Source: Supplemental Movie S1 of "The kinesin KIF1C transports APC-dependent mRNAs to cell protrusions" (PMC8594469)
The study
The authors use live and fixed imaging of cultured mammalian cells to ask how a class of mRNAs, including Net1, reaches its place in the cytoplasm, and what part the cytoskeleton and motor proteins play.

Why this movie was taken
It is the untreated recording of a live NIH/3T3 mouse fibroblast, filmed before the microtubule-depolymerising drug nocodazole was added; the same cell was filmed again after 15 min in the drug (a separate movie). Cells were imaged early in spreading, about 30 min after plating on fibronectin. The cell stably expresses a reporter mRNA (beta-globin coding sequence, 24 MS2 binding sites, mouse Net1 3'UTR) and the MS2 coat protein fused to GFP (MCP-GFP, green), which binds the sites so that reporter mRNA particles appear as green spots. Left: raw signal. Right: the same signal with accumulated tracks of individual spots overlaid; only tracks longer than 2.5 s are drawn, and warmer colours mean straighter (more linear) tracks. Spinning disk confocal, about 6.67 frames per second for 1 min; clock in seconds. Scale bar 5 µm.

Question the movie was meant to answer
Where are the reporter mRNA particles in the untreated cell, and how do they move over one minute?

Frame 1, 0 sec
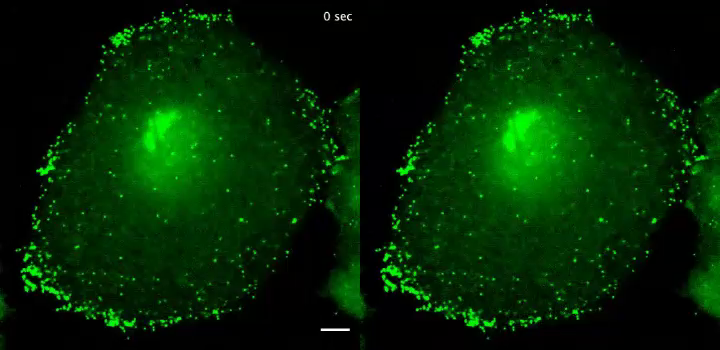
This spreading fibroblast is already holding much of its reporter mRNA at its outer margin: about half of the detectable particles lie within 3 µm of the edge, a zone that makes up only about a fifth of the cell's area. Each spot is a particle of one or a few transcripts, lit by MCP-GFP bound to their MS2 sites. The coding sequence is beta-globin, so the targeting information should lie in the Net1 3'UTR. In other work, Net1 belongs to a group of protrusion-enriched mRNAs regulated by the APC protein, and such mRNAs are held at stable, detyrosinated microtubules (PMC7959543, PMC5638855). Such particles could reach the edge by motor-driven runs along microtubules, or by diffusion followed by capture there. Track straightness over the next minute, and comparison with the same cell in nocodazole, should help separate these possibilities.

At time zero, particles crowd the periphery in dense, uneven clusters, especially along the lower-left margin, while the broad cytoplasm inside holds scattered single spots. The cell therefore concentrates this RNA at particular edge sectors, but one frame does not say whether those sectors are extending or retracting. In other work, such RNAs arrive at protrusions singly and coalesce into multi-RNA clusters where protrusions retract (PMC6639073). The clusters here may be several particles anchored close together, though they are too crowded to count. The diffuse central glow is probably unbound MCP-GFP in the nucleus and the thick cell body around it. One frame cannot show movement, and no tracks have accumulated yet.

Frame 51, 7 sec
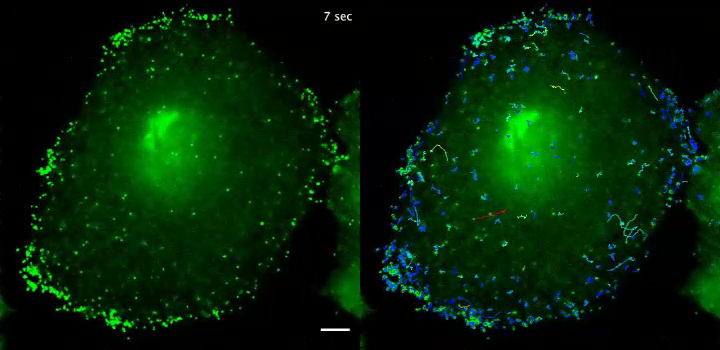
Most reporter mRNA particles stay near where they started, while a few switch to directed travel. Particles in the peripheral clusters leave compact, low-linearity tracks and the clusters keep their positions, which fits tethering or tight confinement at the edge. Many interior particles also jiggle locally, as expected for diffusion in crowded cytoplasm, although tracking in the densest clusters may mix up neighbours.

The straightest exception starts below the perinuclear glow at about 4 s and runs outward, toward the left margin, covering roughly 5 µm in about 3 s. That is nearly 2 µm/s along an almost straight line, too persistent for diffusion and in the range of microtubule motors; outward travel suggests a kinesin, though neither motor nor track is labelled. Another particle follows a bent path toward the same margin, perhaps along a curved microtubule. Neither has reached the edge.

Near the lower-right margin, directed travel is under way from the first second. Two particles follow curved paths there for about 5 µm in 3 s, and one of them starts inward, swings round and is back close to the rim by about 5 s. Motor-driven travel on bent microtubules would explain such paths, so low linearity alone does not rule out transport.

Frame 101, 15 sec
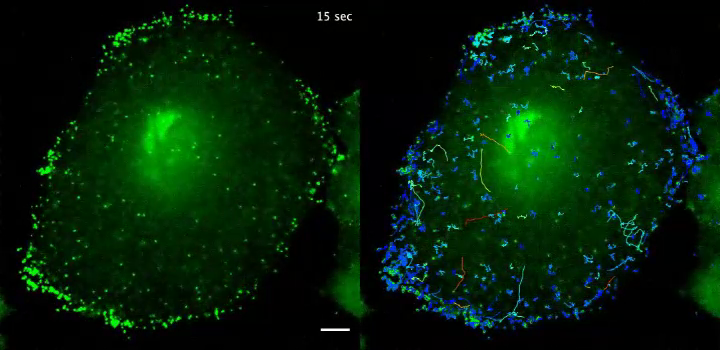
Reporter mRNA particles now make directed runs both outward and inward, so transport is not simply one-way delivery. Between about 7 and 11 s, one particle runs outward some 8 µm to the lower margin, then bends along it, an arrival at the edge though not proof of capture. From about 12 s another heads toward the lower-left edge with a kink, perhaps where it changed tracks. The earlier straight run ends by about 10 s, short of the edge, after a small hook; the particle may have detached, paused or left focus.

Beside the nucleus, one particle moves inward and another skirts it, both near 2 µm/s. If plus ends face outward, as in most fibroblasts, kinesin probably drives the outward runs and dynein the inward one. Meanwhile the edge clusters hold their places, with mostly compact tracks, so the peripheral store probably depends on retention as well as occasional fast delivery.

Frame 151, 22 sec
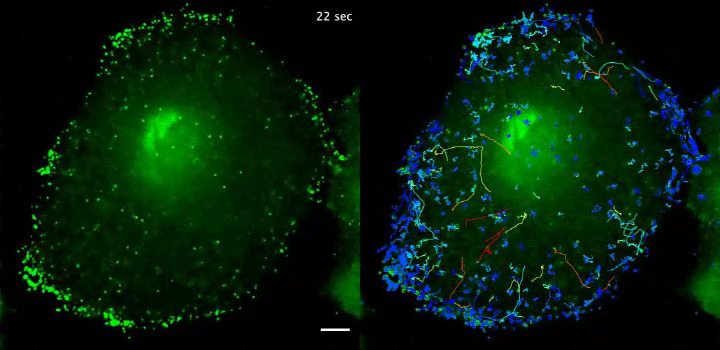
Single reporter particles, or the motors pulling them, now switch routes and directions. The particle skirting the nucleus jitters near 16 s, turns almost at a right angle and runs about 7 µm outward in 2-3 s, then stalls short of the left margin. A stop before a sharp turn fits a transfer between crossing microtubules, though none are visible.

Below the nucleus, several straight tracks overlay nearly one line. At least one particle travels outward along it from about 16 s, pausing at 20-22 s. The tracks' high linearity argues against a particle shuttling back and forth; separate particles, or one whose track was split, are more likely. Another particle jiggles, then by 22 s runs outward into that line, suggesting a shared microtubule or bundle.

Reporter mRNA also leaves the periphery. Between about 15 and 19 s one particle runs some 9 µm inward from the lower-right margin at about 2 µm/s, the clearest departure from the edge zone here and probably dynein-driven if minus ends lie centrally. Another climbs toward the nucleus at about 18-22 s. The kinked particle noted earlier stops near the lower-left rim by about 16 s. The edge clusters hold their positions throughout, so two-way traffic coexists with a stable peripheral store.

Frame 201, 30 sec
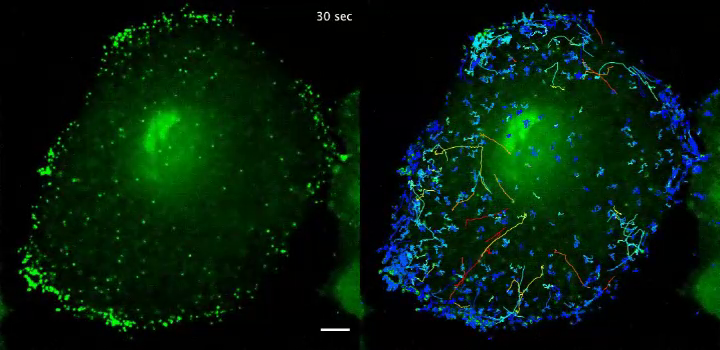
Reporter mRNA particles keep using a few common routes, so transport probably follows a limited set of microtubules or bundles. The outward-moving particle below the nucleus continues along the line I noted, covering about 5 µm more by roughly 25 s, then stalls part-way. Over the same seconds, another particle carries that line on almost to the lower margin and stops there at about 26 s. Together these runs trace a corridor some 17 µm long, strengthening the shared-route reading. Closer to the lower edge, a second particle runs outward and merges into an older path.

Direction remains changeable. Between about 25 and 30 s a particle skirts the nucleus for nearly 6 µm at just over 1 µm/s, slower than the fastest runs but steady enough for a motor. Above the nucleus, another moves about 4 µm outward, then turns sharply back, as a kinesin-to-dynein switch or a change of microtubule would produce. Another follows a curve parallel to the upper margin, so some travel is neither clearly outward nor inward.

The edge clusters stay put despite these runs, again favouring retention there.

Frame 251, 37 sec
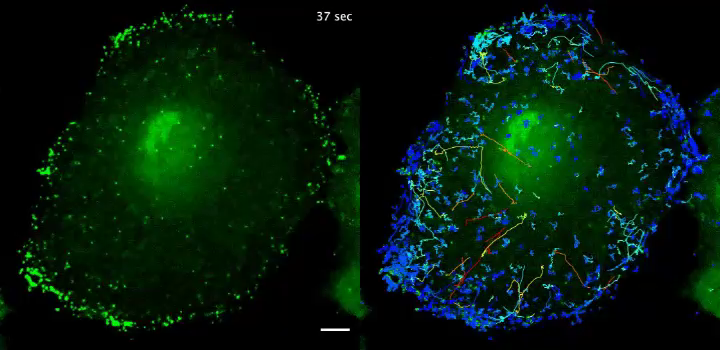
Most directed reporter particles now travel outward, and one delivery appears to end in retention. A particle that had run down toward the lower-left margin pauses, resumes at about 30 s and reaches the inner side of the edge cluster by about 32 s; a spot then stays fixed where it stopped, as transport followed by capture would produce, although crowding leaves its identity uncertain. From about 30.5 to 34 s another particle takes a curved path of some 8 µm into the upper-left cluster at about 2 µm/s. Between about 33 and 36 s a third runs nearly 5 µm toward the lower-left edge, close to the corridor but offset from it, suggesting neighbouring microtubules.

Another particle crosses the perinuclear glow outward at about 30-32 s and stops at its left side; it probably passes over or under the nucleus. It moves on the line that an inward particle used around 12-15 s, but in the opposite direction, so one microtubule or bundle probably serves both kinesin- and dynein-driven cargo.

Inward transport continues too: around 32-35 s one particle moves several micrometres inward from just inside the left margin, then stops. It is not seen to leave a cluster. These are still few among many locally jiggling particles, and the edge clusters keep their positions and their share of the RNA.

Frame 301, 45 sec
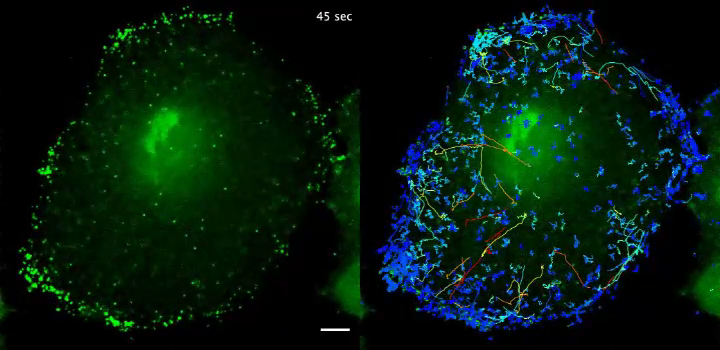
Reporter mRNA particles return to routes used earlier, which supports long-lived microtubule tracks taken by successive cargoes. From about 37 to 41.5 s, the particle that had paused beside the perinuclear glow resumes and runs some 8 µm outward at nearly 2 µm/s, onto the left-hand route where another turned toward the margin around 16-19 s. Near the end of the lower-left corridor, a particle runs outward at about 40-42.5 s along a line used by others at 23-30 s and nears the inner side of the edge cluster. Kinesin would explain that run, but its track ends there and does not show anchoring.

Along the lower-right margin, traffic runs both ways on a path parallel to the edge. A particle that had been still starts moving at about 37 s, travels roughly 5 µm along the margin in 2 s, then turns back; another passes it in the opposite direction at about 38 s. Opposite motors on shared microtubules, or antiparallel microtubules, could do this, and a confined particle near the edge can evidently be set moving again. Above the nucleus, another moves outward from about 40 s, covering 6-7 µm by 45 s.

The peripheral clusters still hold their places, so the balance between traffic and retention has not visibly shifted.

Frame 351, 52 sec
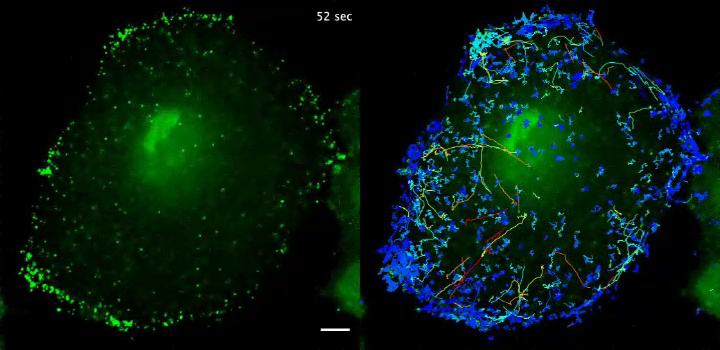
Particles that had been jiggling locally switch to directed runs, so the confined and transported populations are probably one pool of mRNA that engages motors only now and then. The clearest case lies between the nucleus and the right-hand margin, a region with few straight tracks so far. There a particle lingers in one place, traces a small bend at about 46-48 s, then runs roughly 3 µm outward within about 2 s. It stops well short of the edge at about 50 s and does not resume by 52 s. The brief run at motor-like speed fits a kinesin engaging and then letting go or stalling.

Older routes are used again. At about 45-48 s another particle leaves the perinuclear glow and runs outward along the left-hand route before stopping part-way, while a different one covers the outer end of that route and reaches the left-margin cluster at about 49 s, where a spot then stays. From about 48 to 51.5 s a particle follows the curved path into the upper-left cluster that one took at 31-34 s. Just below the nucleus, a particle starts outward at about 49-50 s toward the lower-left corridor.

Particles over the perinuclear glow still make compact tracks, and the edge clusters hold their positions, so retention still dominates at the margin.

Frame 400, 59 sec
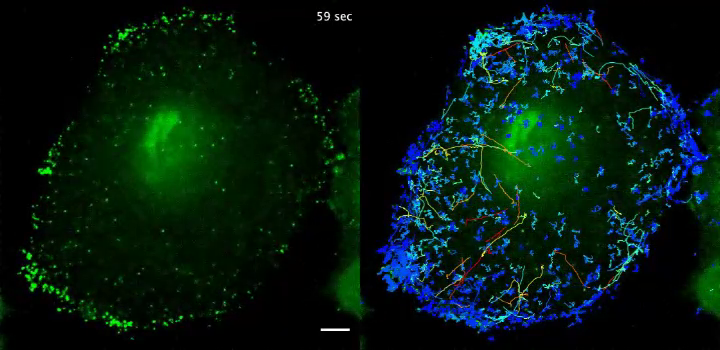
Reporter mRNA particles keep making occasional fast runs while the edge store stays in place. The particle from just below the nucleus enters the lower-left corridor and moves along it until about 56 s, some 11 µm in 7 s, so that route has served cargoes for over half a minute. Between about 52 and 54 s, another moves several micrometres down the concave left margin, from the direction of the upper-left cluster toward the next one. This could be motor transport on a microtubule parallel to the membrane, so clusters might exchange RNA directly, although it is not seen to join the lower cluster.

Several other runs head outward. From about 51 to 54.5 s a particle travels some 6 µm to the left rim; another, moving at about 1 µm/s since 50 s, enters the upper-left cluster by 57 s; and from about 56.5 s one leaves the upper side of the nucleus toward the top margin, covering 5-6 µm by 59 s.

After one minute the clusters occupy the same edge sectors and hold the same share of the particles, though their fine pattern has partly rearranged and the signal has bleached. Most particles remain locally confined; accumulated tracks overstate how many move at any moment. Retention plus rare bidirectional transport fits best. If microtubules carry these runs, nocodazole should abolish them; whether the clusters persist would test whether anchoring also needs microtubules.

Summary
This spreading fibroblast keeps about half of its detectable Net1-3'UTR reporter particles within 3 µm of its edge, in clusters, and a small share of particles makes fast, directed trips through the cytoplasm. The clusters are present at 0 s and keep their places and their share of the RNA through 59 s, so their assembly was not filmed. Most tracked particles, at the edge and inside, stay locally confined. Against this background, curved runs occur near the lower-right margin from the first second, a straight outward run reaches nearly 2 µm/s at 4-7 s, and another particle reaches the lower margin by about 11 s. Inward runs appear by 15 s, including one of some 9 µm away from the lower-right margin at 15-19 s. Successive cargoes share routes: a corridor some 17 µm long carries particles at 16-30 s and again at 53-56 s. Particles pass each other in opposite directions along the lower-right margin near 38 s. Some outward runs end at edge clusters, at about 32, 34 and 49 s, and spots then stay there. Such speed and persistence fit motors on microtubules, probably kinesin outward and dynein inward, though neither was labelled. Retention at the edge plus rare two-way transport fits best, but how particles are held remains unknown.

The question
The movie answers the question clearly in outline and partly in mechanism. Reporter particles are enriched in peripheral clusters, with single particles scattered through the cytoplasm, as the 0 s frame shows and the 59 s frame confirms. Most move little, leaving compact, low-linearity tracks. A minority makes straight or bent runs of several micrometres, mostly outward but also inward and along the margin, visible by 15 s and abundant in the accumulated tracks at 30, 45 and 59 s. Those overlays overstate how many particles move at once; in other work about 5% of tracks of a related NET1 reporter were long and directed, and they depended on KIF1C (PMC12002053). Crowding makes tracks inside clusters less reliable. This movie alone cannot show that microtubules carry the runs. In the separate recording of the same cell after nocodazole, long straight tracks are nearly absent and only about a fifth of particles lie within 3 µm of the edge, as expected for an even spread, so both the runs and the edge store appear to need microtubules.

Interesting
1. RNA clusters sit mainly at convex edge sectors, whereas the concave left margin between two clusters and the straight lower-right margin are sparse at 0 and 59 s. Anchoring may follow adhesion sites or the history of protrusion and retraction. I am confident of the pattern, not the cause. Imaging edge motion with APC and adhesion markers, or imposing cell shape on micropatterns, would test it.

2. Long straight runs are commoner on the left and lower sides than right of the nucleus, where most directed travel is curved and close to the margin. Stable microtubules may be unevenly distributed, or bent parallel to the right-hand edge. Confidence is moderate, with one cell and one focal plane. Labelling total and detyrosinated tubulin during tracking would test it.

3. Tracks in the upper-left cluster are more linear than those in the lower-left cluster by 15 s and remain so. Particles there may be held more loosely or exchange faster. Confidence is low, because linking errors between neighbours could produce this. Photobleaching or photoactivating single clusters, with sparser labelling, would measure exchange.

